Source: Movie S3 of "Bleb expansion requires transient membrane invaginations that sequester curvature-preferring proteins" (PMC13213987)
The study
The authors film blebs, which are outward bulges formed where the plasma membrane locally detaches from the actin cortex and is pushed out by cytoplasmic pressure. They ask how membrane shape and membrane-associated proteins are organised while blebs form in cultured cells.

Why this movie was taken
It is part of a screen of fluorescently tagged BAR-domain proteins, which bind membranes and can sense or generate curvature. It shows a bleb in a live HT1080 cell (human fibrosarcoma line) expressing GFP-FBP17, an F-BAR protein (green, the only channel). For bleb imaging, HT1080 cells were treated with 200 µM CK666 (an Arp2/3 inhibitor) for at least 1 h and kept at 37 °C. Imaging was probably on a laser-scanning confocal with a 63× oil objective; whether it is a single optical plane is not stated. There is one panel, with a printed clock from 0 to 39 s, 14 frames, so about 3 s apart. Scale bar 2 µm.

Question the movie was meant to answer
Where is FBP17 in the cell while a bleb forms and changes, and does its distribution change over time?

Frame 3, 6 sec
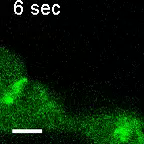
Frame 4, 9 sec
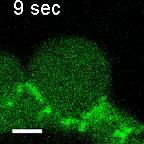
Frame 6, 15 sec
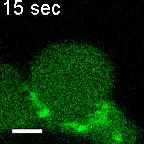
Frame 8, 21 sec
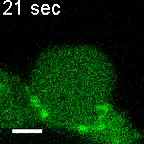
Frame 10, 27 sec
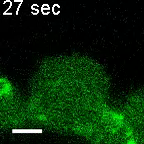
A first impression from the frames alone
FBP17 marks the abandoned cell edge within 3 s of bleb eruption, while the dome has none. Seen: the front advances about 4 µm between frames 3 and 4, and by frame 4 a broken FBP17 arc crosses the base while the dome is dim and even. The arc then sharpens into streaks and spots that last about 15 s. Known: FBP17 prefers membrane bent toward the cytoplasm, and a cortex can stay behind when membrane detaches. Inference: FBP17 binds folds or tubules still tethered to the old cortex, or binds the old cortex itself. It would then report membrane that failed to detach.

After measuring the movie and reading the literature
Curvature protein lines the base of new blebs
When a blister-like bulge pops out of the cell, a membrane-bending protein usually appears within seconds along the line where the cell edge used to be and is not enriched on the bulge; this is the source paper's own main result, which places the protein on thin inward membrane tubes.

The reader's stronger idea, that FBP17 reports membrane that failed to detach, could not be tested: it needs membrane dye and actin together in fast z-stacks, and no available movie has them. The observation itself holds.

A bleb erupts between frames 3 and 4, its front moving about 4 µm. In frame 4 a broken line of GFP-FBP17 crosses the base at 178 grey levels. The same shape moved into the dome gives 63 ± 4, and the same pixels earlier gave 60, 60 and 83. The line lies inside the earlier outline, a median 0.66 µm deep, or 0.33 to 0.85 µm depending on threshold. The dome carries even, diffuse GFP with no bright rim. The line then shrinks, from 2.05 to 0.84 µm2 by frame 9, and has nearly gone in frame 10. Small patches at the left end and lower right preceded the eruption.

Over the five FBP17 movies, all HT1080 cells, a new or enlarged base line follows 9 of 11 eruptions. It fails twice in Movie S10: one bleb had no clear line, and one had the same patches before. The speed is less general. Here it is within 3 s, 1 of 1; in S4, filmed each second, the dome is visible by 4-5 s but FBP17 only at about 8 s. S5, S6 and S10 are too slow to test it.

The best explanation is that FBP17 coats narrow membrane tubules at the bleb base. The main movie shows only where and when FBP17 appears. Its target comes from the paper: dye overlap (Fig. 2B-D), electron microscopy in Ba/F3 cells (Fig. 1C-D), loss of the line without the F-BAR domain but not without SH3 (Fig. S2E), and no line with GFP alone (Fig. 5C). The first reader's main refuting tests have thus been done, and the tubule reading survives. Binding to the old cortex is disfavoured, although cortex does remain beside the tubules (Fig. S5A-B).

Whether the tubules are leftover membrane or newly made stays open. One S1 bleb has a dye line that is continuous at 3-6 s and broken by 15 s, but out-of-plane membrane would look the same, and the paper's counts rising from zero favour growth (Fig. 2F-G).

The nearest paper is the source, PMC13213987. Fig. 2A shows this very bleb, and its Discussion already proposes that cortex attachment helps nucleate the tubules. Little is left as new, so it scores low.

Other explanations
1. FBP17 binds the old actin cortex itself, about 3%. For: residual cortex lies at the original boundary next to FBP17 (Fig. S5A-B). Against: F-BAR is needed and SH3 is not; membrane dye overlaps.
2. Soluble GFP, thickness or focus, about 1%. Against: GFP alone, FBP17 without F-BAR and most tagged BAR proteins make no base line; the arc is 2.8 times the dome, unsaturated.
3. FBP17 patches already present before eruption, about 1% for this arc. For: in S10 one of 7 eruptions had the same patch area before and after (0.77, 0.82 µm2) and most had some bright pixels before; here the left end and the right patch. Against: 90% of arc pixels were below 1.6x cytosol in frame 3; base area rose at 5 of 7 S10 eruptions; the S4 arc was empty to 7 s.
4. A question inside the best explanation: base membrane retained and broken into threads, or grown anew. In S1 (1 bleb) the base dye line covers 1.0 and 0.96 of columns at 3 and 6 s and 0.61 at 15 s. Retention would give this; so would out-of-plane neck membrane, and the line was placed by hand. Fig. 2F-G counts and lengths rise from zero, favouring growth, but count FBP17 rather than membrane. Undecided.

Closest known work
PMC13213987 (opened; source paper, nearest): same bleb and same finding, plus membrane dye, CLEM, truncations and Lifeact. It stresses new invagination, the reader failed detachment. Left as new: only the undecided origin of the base membrane and an offset value that depends on threshold.
PMC13083957 (opened by keyword only): CaMKII in expanding blebs; the passage returned contained no FBP17 base line.
Abstract only: PMC6925243 (FBP17 at caveolae, tension buffering), PMC7649350 (disordered region in FBP17 curvature sensing), PMC12864879 (curvature-driven Cdc42-FBP17-N-WASP clusters); PMC10753850 (commentary on blebs in cancer signalling). None mentions an FBP17 line at a bleb base in the text returned.

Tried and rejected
Sharpening: mostly shrinkage. A firm offset: it moves with the threshold and includes 3 s of unseen motion. The S6 distance in a check used a wrongly detected scale bar; replaced by a check. S4 CellMask at the arc stays at 147-176 throughout because bright membrane is adjacent, so it cannot time membrane arrival.
S10 events: 8 detected. I excluded frame 9, the continued growth of the frame-8 bleb. Of 7 left, frames 3, 8, 12, 19, 23 gained base area above 2x (0.48 to 1.45, 0.20 to 1.13, 0.04 to 0.81, 0.08 to 0.64, 0.20 to 1.53 µm2). Frame 5 did not (0 to 0.03), and frame 17 was unchanged (0.77 to 0.82). These blebs may come from one cell, so they are not independent.

